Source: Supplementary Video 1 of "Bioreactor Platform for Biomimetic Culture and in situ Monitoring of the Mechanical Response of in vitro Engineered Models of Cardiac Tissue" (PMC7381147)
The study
The authors build a bioreactor that cyclically stretches engineered cardiac tissue and measures its passive force during culture. They test it on ring-shaped constructs of neonatal rat cardiac cells (about 80% cardiomyocytes, 20% fibroblasts at seeding) in fibrin hydrogel.

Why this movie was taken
It is part of the electrical function tests. The construct had 5 days of static culture, then 4 days of uniaxial cyclic stretch (10% strain, 1 Hz), and was collected at day 9. For filming it lay in medium in a Petri dish at 37°C between two carbon rod electrodes and received rectangular pulses (2 ms, 1 Hz). Single-panel bright-field view, no fluorescent marker, at 2X or 4X; only part of the ring fits in the field and appears as a dark curved band. Recordings in the study were made at 20-40 frames per second; the exact rate, field strength and scale for this file are not given.

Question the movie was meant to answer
How does the construct behave under external electrical pacing, and does any movement follow the pulses?

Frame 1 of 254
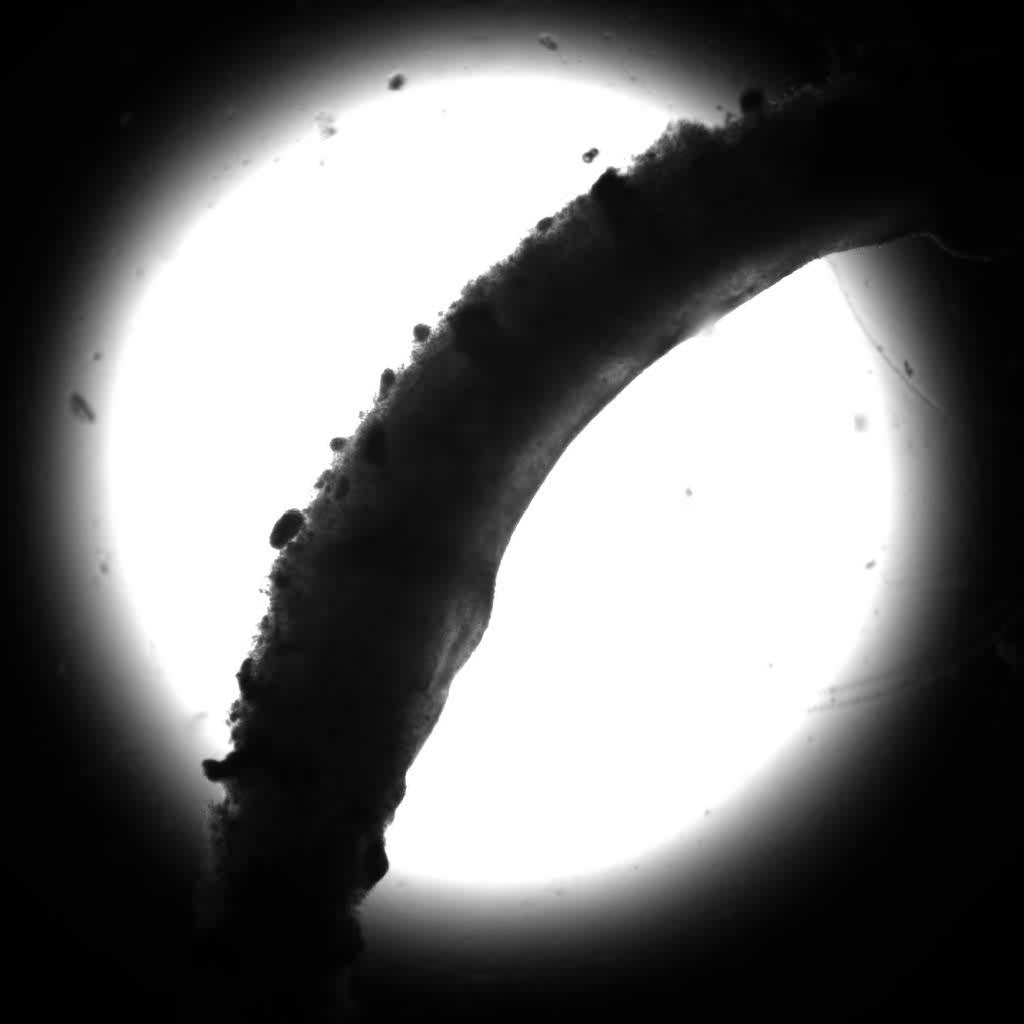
The tissue is one arc of a ring of neonatal rat cardiomyocytes and fibroblasts that have been remodelling fibrin for nine days, the last four under cyclic stretch. In such constructs, fibroblasts generally pull on and compact the gel while adding matrix, and cardiomyocytes align, build sarcomeres and couple through gap junctions. The field between the carbon electrodes should depolarise cardiomyocyte membranes. If they reach threshold, sodium channels fire, calcium enters through L-type channels and triggers release from the sarcoplasmic reticulum, and myofilaments shorten. Whether the whole band twitches once per 2 ms pulse, at 1 Hz, depends on excitable, coupled cells and a matrix that transmits their force.

Here the ring has held together as a continuous, thick band, so opaque that its interior cells cannot be resolved. Along most of the arc its inner margin is fairly smooth and slightly more translucent, probably a compacted layer drawn taut by cell traction around the central hole. Beyond a fold, toward one end (the rough end), the inner margin becomes irregular and carries a dark clump, so compaction is uneven along the ring. The outer margin is ragged and studded with rounded clumps, probably cell aggregates or loosely attached, perhaps dead, material that never integrated. One still frame cannot show whether the tissue is relaxed or mid-twitch, nor whether its cells are excitable. Displacement of these margins, recurring at a steady interval, will be the test.

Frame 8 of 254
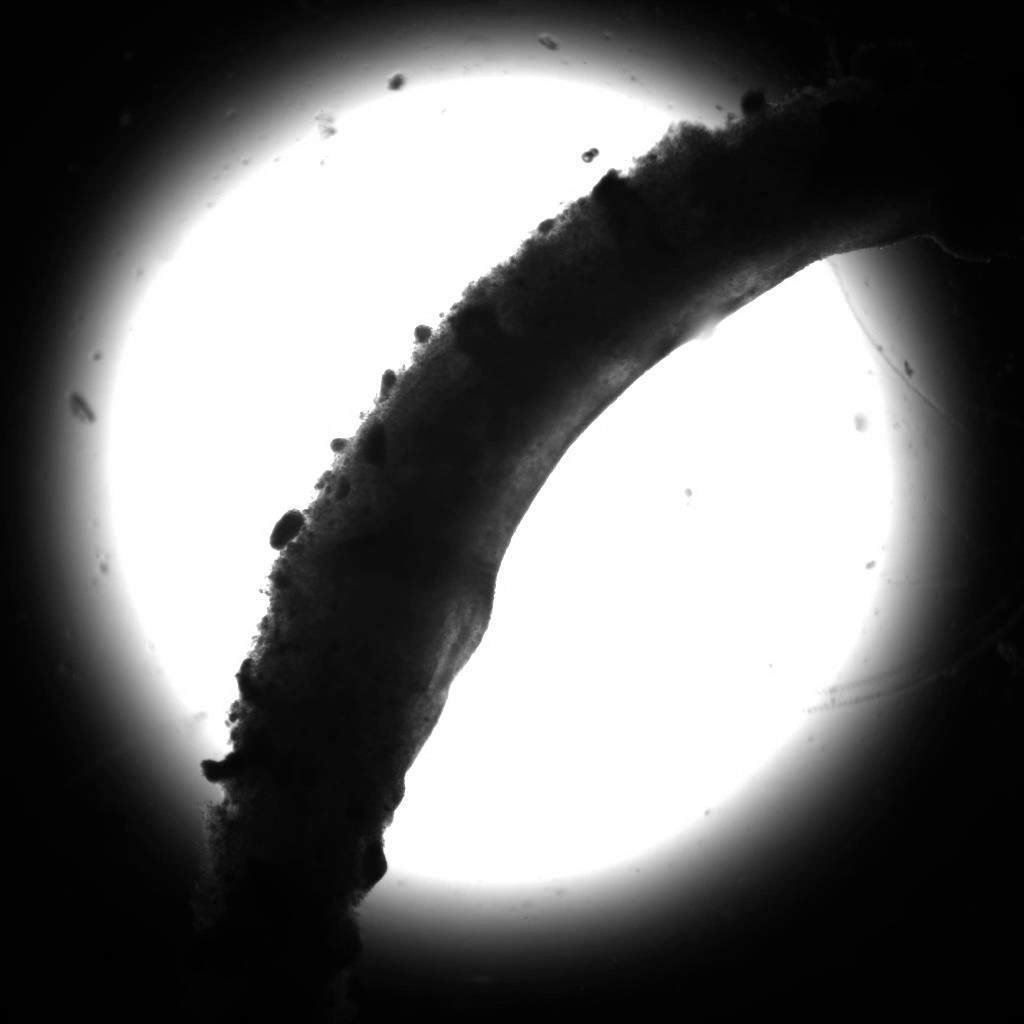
The construct is finishing a relaxation: its cardiomyocytes contracted just before filming began, and the band is settling to its resting shape. Over the first three or four frames the rough end moves away from the central hole while the middle of the arc and the outer margin toward the other end settle inward. After about frame 5 the band is almost still. Loose particles in the medium stay put throughout, so the tissue itself is moving. The displacement is small, roughly two thousandths of the field width, which makes it a remnant of a contraction and not a new one.

At the study's 20-40 frames per second, these seven steps cover roughly 0.2-0.35 s, only part of one 1 Hz pacing cycle. Cardiomyocytes end a beat by pumping calcium back into the sarcoplasmic reticulum and exporting it through sodium-calcium exchange, so cross-bridges detach. The quick settling followed by stillness fits the last of that process, with passive matrix tension and fibroblast tone then holding the shape. It shows that the tissue has moved on its own account, but one tail cannot say whether a pulse started the beat.

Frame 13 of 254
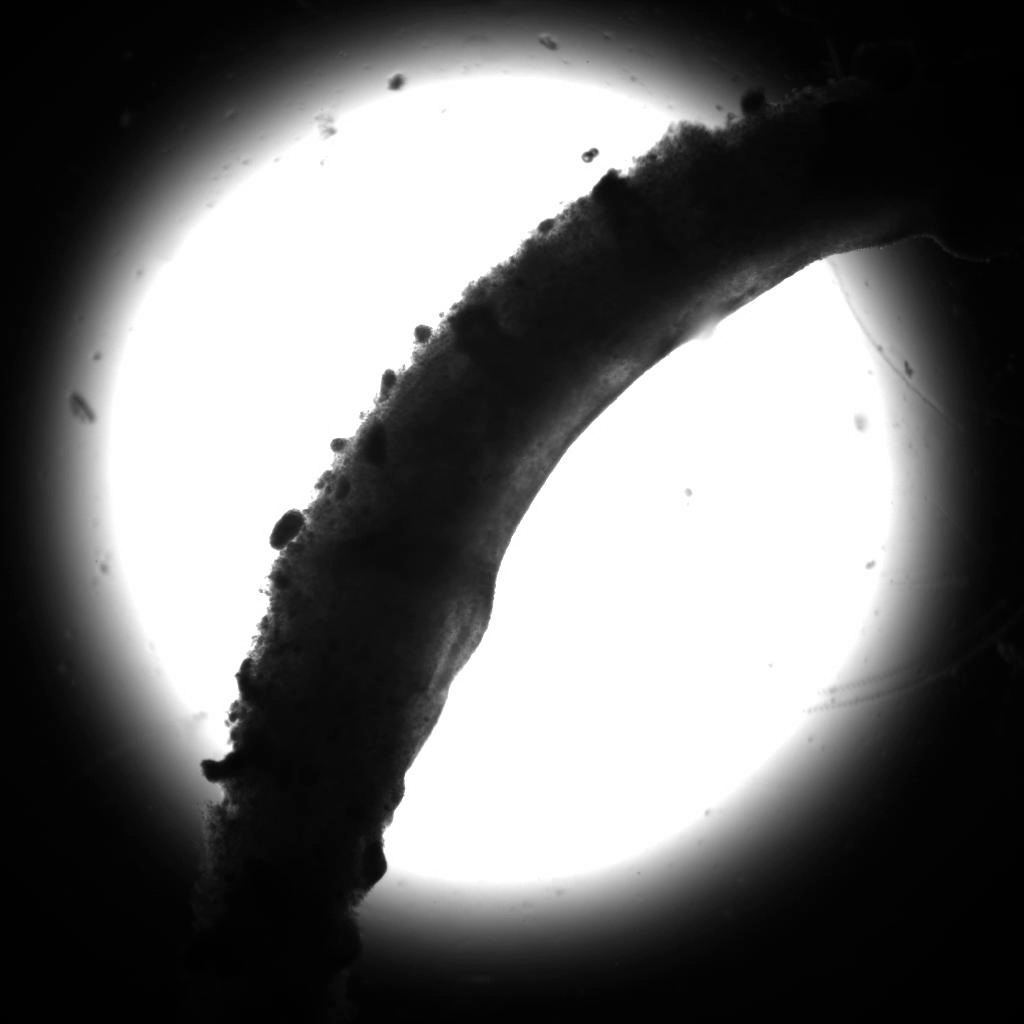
The construct is mechanically quiet: its inner margin, the fold along it and the outer clumps hold their positions to within a fraction of what they moved at the start, so no new twitch has begun. This supports reading the opening movement as the end of an earlier beat. In comparable neonatal rat fibrin tissues a twitch rises to its peak in about 70 ms and relaxes in about 90 ms (PMC4160570), so a new contraction should have shown itself within these five steps (roughly 0.13-0.25 s).

The cardiomyocytes are probably in diastole, with cytosolic calcium too low for many cross-bridges to form, while matrix and fibroblast tension hold the band's shape. The steadiness also gives a resting baseline against which later displacement can be judged. Only about 0.3-0.6 s has passed since the first frame, less than one pacing period, so the next pulse may not yet have come and failed capture is not excluded.

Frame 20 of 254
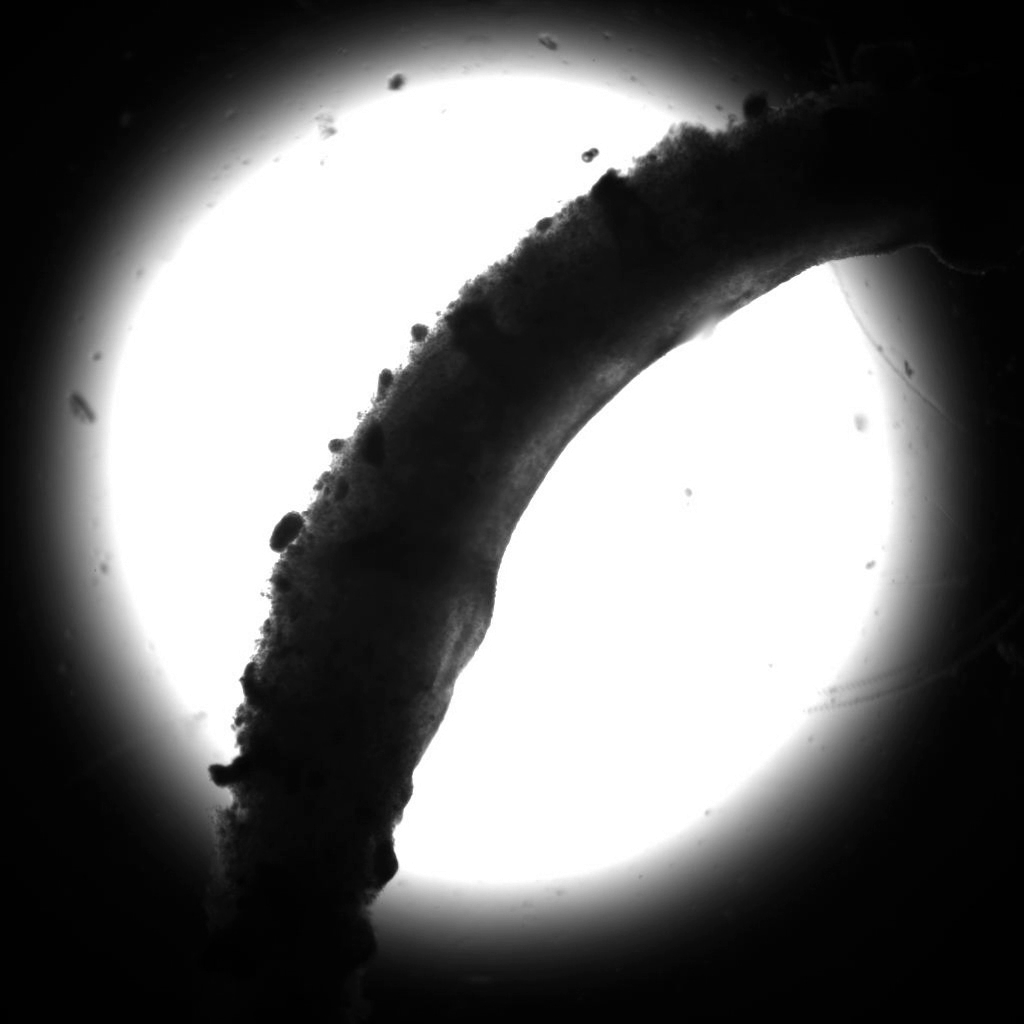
The construct has begun to contract. After holding still for about four more frames, both ends of the visible arc swing toward the central hole, while clumps at its mid-outer edge shift very slightly outward, so the band bends more tightly. Loose particles in the dish stay put, which rules out stage drift. The movement builds over the last three frames, roughly 0.08-0.15 s at the study's rates, and no relaxation is visible yet.

A rise this quick fits a cardiomyocyte twitch: calcium release lets cross-bridges form, and aligned cells pull along the band. Fibroblast traction is far too slow. Both ends moving together suggests coupled excitation, or active tissue dragging passive neighbours through the matrix. The tighter bend probably means that shortening is stronger along the inner, compacted side, though contraction outside the field could also pull the ends.

The tissue is therefore excitable, but without a pulse marker, pacing and spontaneous beating cannot be told apart; repetition near 1 Hz would favour capture.

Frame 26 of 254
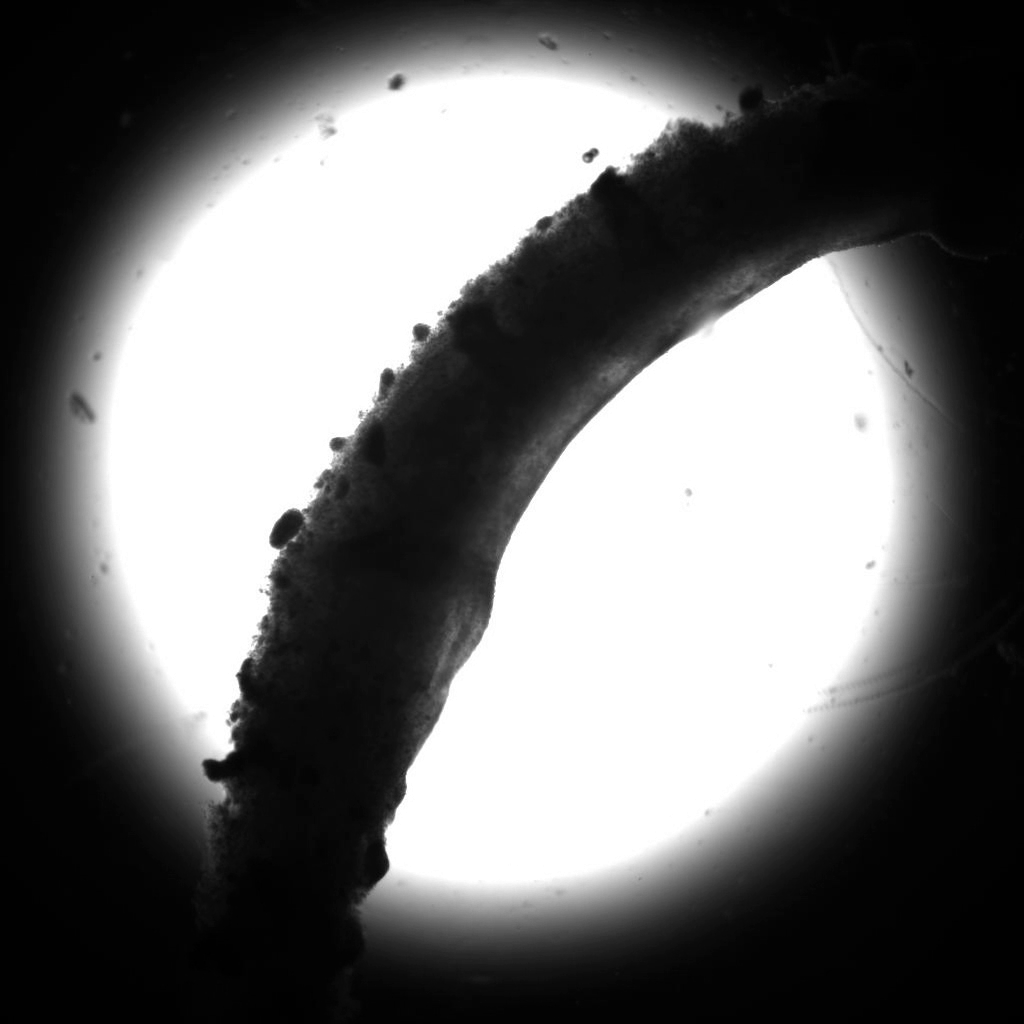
The construct reaches the peak of its twitch and relaxes in two overlapping steps. Both ends are furthest inward around frames 20-21. The rough end has then recovered about half its swing by frame 23. The other end recoils faster and by frame 24 has passed its resting place to sit outward of it. Meanwhile the middle of the arc keeps moving outward, peaking around frames 22-24. All of this is returning at frame 26, where the middle is still about halfway out and the rough end keeps about a fifth of its swing, so relaxation is not finished.

The rise takes about three frames and the fall is already longer, 0.15-0.3 s at the study's rates, which fits one cardiomyocyte beat. Cytosolic calcium is probably falling as SERCA refills the sarcoplasmic reticulum and sodium-calcium exchange exports the remainder. Cross-bridges then detach, and the elastic fibrin and cell-made matrix restores the band's shape.

The late outward shift is unlikely to be simple unbending. The unanchored ring may be swinging as tension falls, or tissue outside the field may still be pulling. This late shape, with the rough end slightly in and the rest of the arc slightly out, is also what frame 1 showed, so that frame caught the tail of an earlier beat. Only a second full twitch will give the interval.

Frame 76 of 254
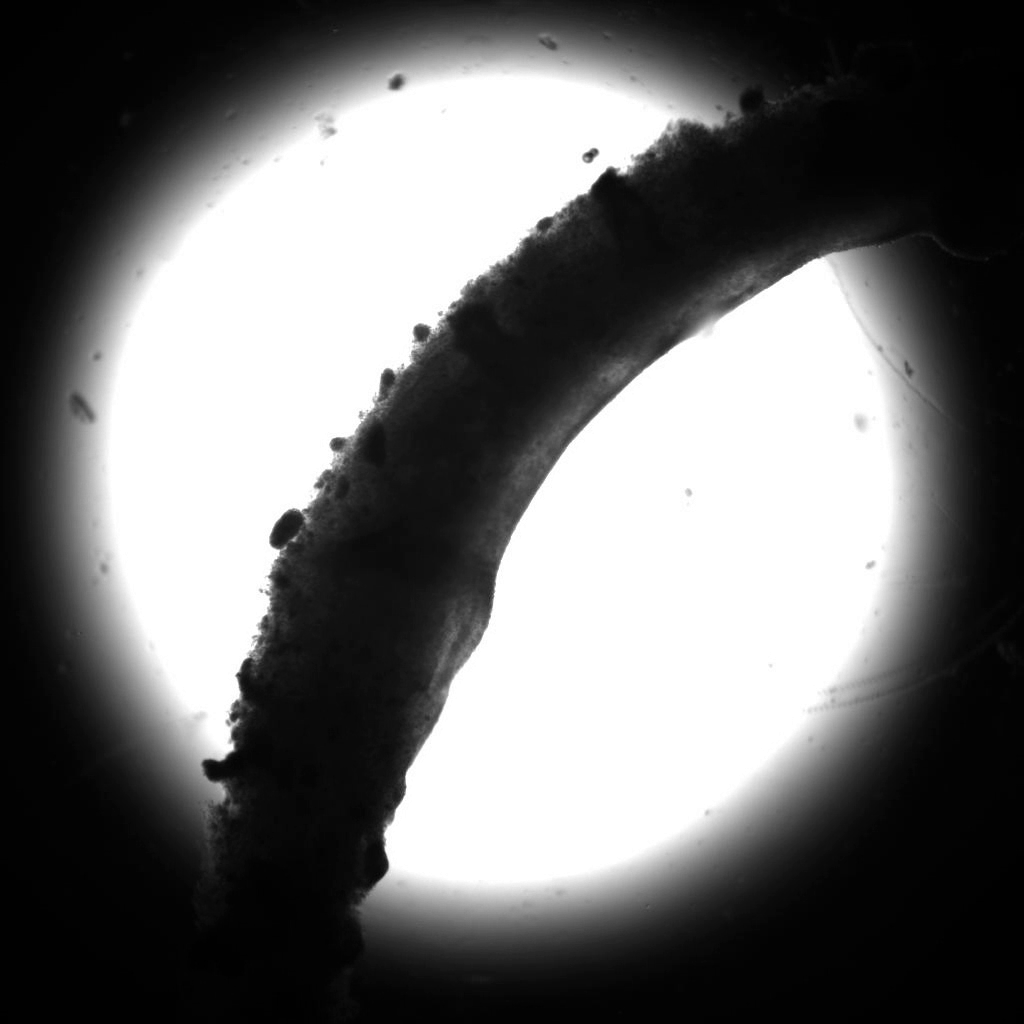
The construct finishes its first full beat by about frame 28 and then twitches twice more, so its cardiomyocytes are beating repeatedly. The second contraction starts near frame 42 and peaks near frame 45; the third starts near frame 67 and peaks near frame 70. In each, both ends swing toward the central hole while the mid-outer clumps shift outward. By frame 73 the rough end has recovered a little more than half its swing, while the middle of the arc and the outer margin toward the other end are near their outward extreme. At frame 76 all are on the way back but not yet at rest. Cardiomyocyte calcium removal probably ends the active pull, while the late swing probably adds passive ring motion or contraction outside the field.

The three peaks are 24.7 frames apart, 0.6-1.2 s at the study's rates. That includes 1 Hz and favours capture, but spontaneous beating remains possible without a pulse marker.

The rough end travels nearly the same distance in each beat, and frames 26 and 76, at almost the same point after a peak, show nearly the same shape. The band therefore relaxes to the same length, with no visible contracture, slippage or matrix damage over this short period.

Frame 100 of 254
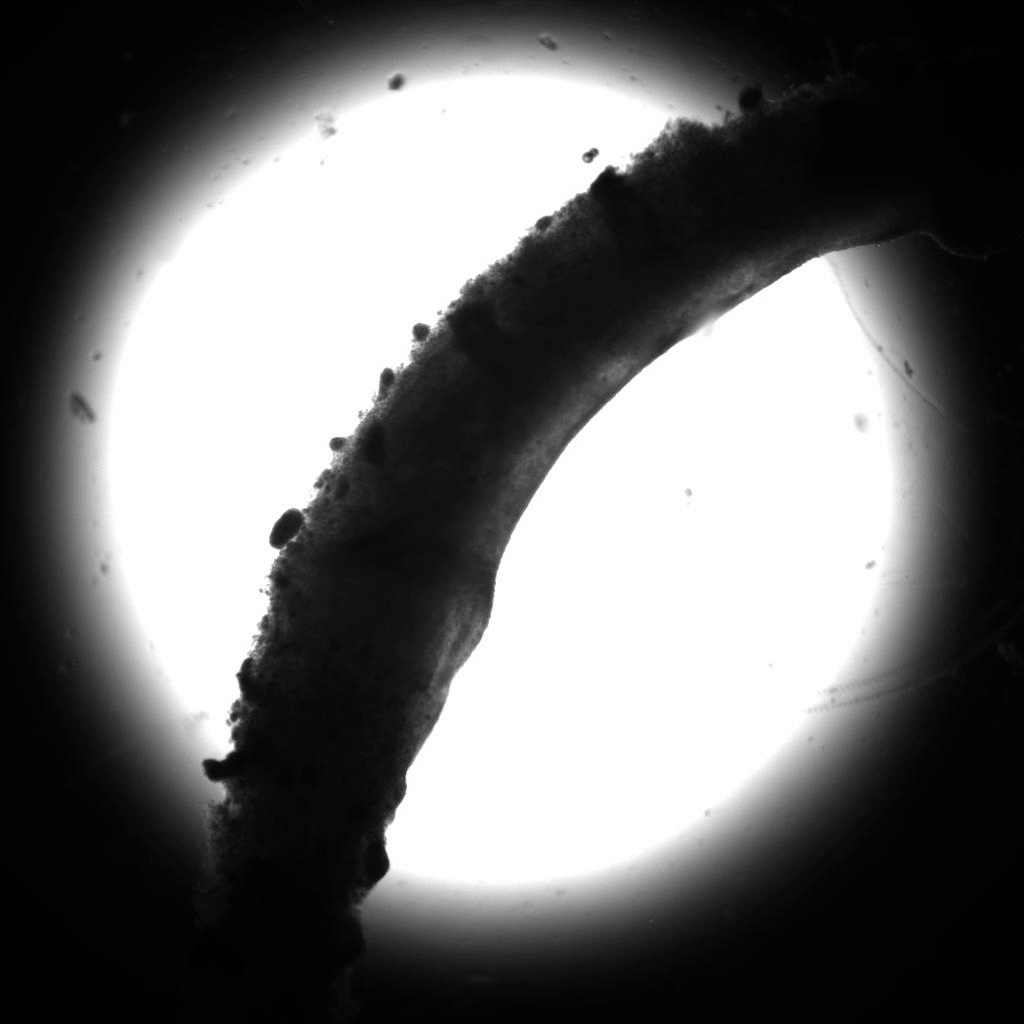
The construct settles by about frame 78, rests, and beats once more, which suggests that its cardiomyocytes repeat the cycle steadily. The band holds its relaxed shape until about frame 91, then contracts to a peak between frames 94 and 95. Both ends swing toward the central hole and the mid-outer clumps shift outward, as before. At frame 100 the rough end keeps about a fifth of its swing and the middle of the arc is still roughly halfway out, so relaxation is well under way but unfinished.

This contraction comes about 25 frames after the one near frame 70, the same interval as the two before it. Those beats would be 1 Hz if the recording ran at just under 25 frames per second, but the rate is not given and spontaneous beating could also be regular. The quiet phase, roughly half the cycle, probably lets sodium channels recover and the sarcoplasmic reticulum reload with calcium before the next activation.

The relaxed shape is essentially unchanged, so there is still no sign of incomplete relaxation building up. Peak displacement of the rough end differs by only a few per cent from earlier beats, so there is no alternation of strong and weak contractions.

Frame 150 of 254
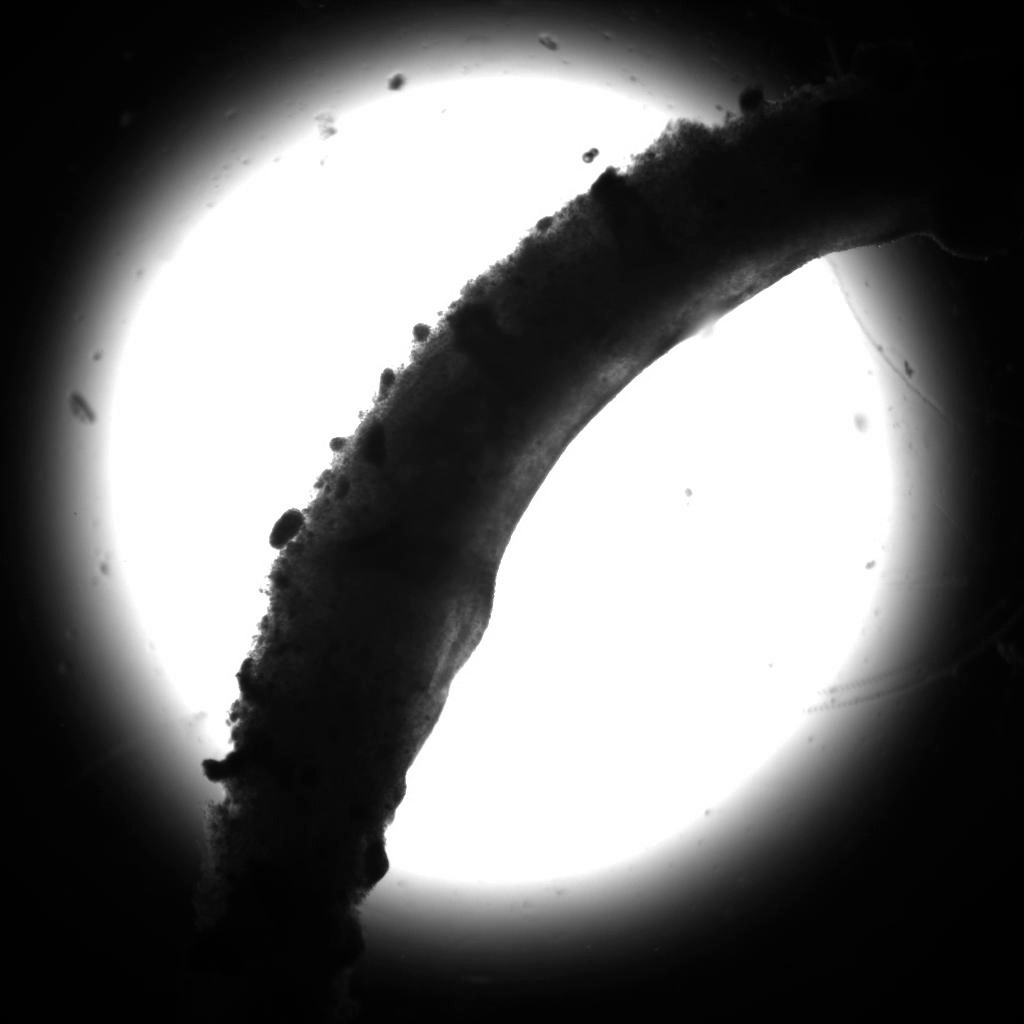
The construct beats twice more with no visible change in its resting state, so its cardiomyocytes are probably clearing calcium and regenerating ATP fast enough to relax fully between twitches. The first contraction peaks near frame 119 and the second near frame 144, with rest from about frame 128 to 141 between them. In both, the two ends are pulled toward the central hole and the mid-outer clumps sit outward. By frame 147 the rough end has recovered a little over half its swing, while the other end has recoiled past its resting place and the middle of the arc is near its outward extreme. By frame 150 all three are settling, consistent with the late swing noted earlier.

Every interval since the first full beat has been close to 24.7 frames, with no beat skipped or added. Such regularity strengthens the case for one response per pulse, but steady spontaneous pacemaking remains possible.

At matching points in the cycle, frames 100, 125 and 150 show nearly the same shape. The matrix therefore returns elastically, with no visible contracture or creep over these beats.

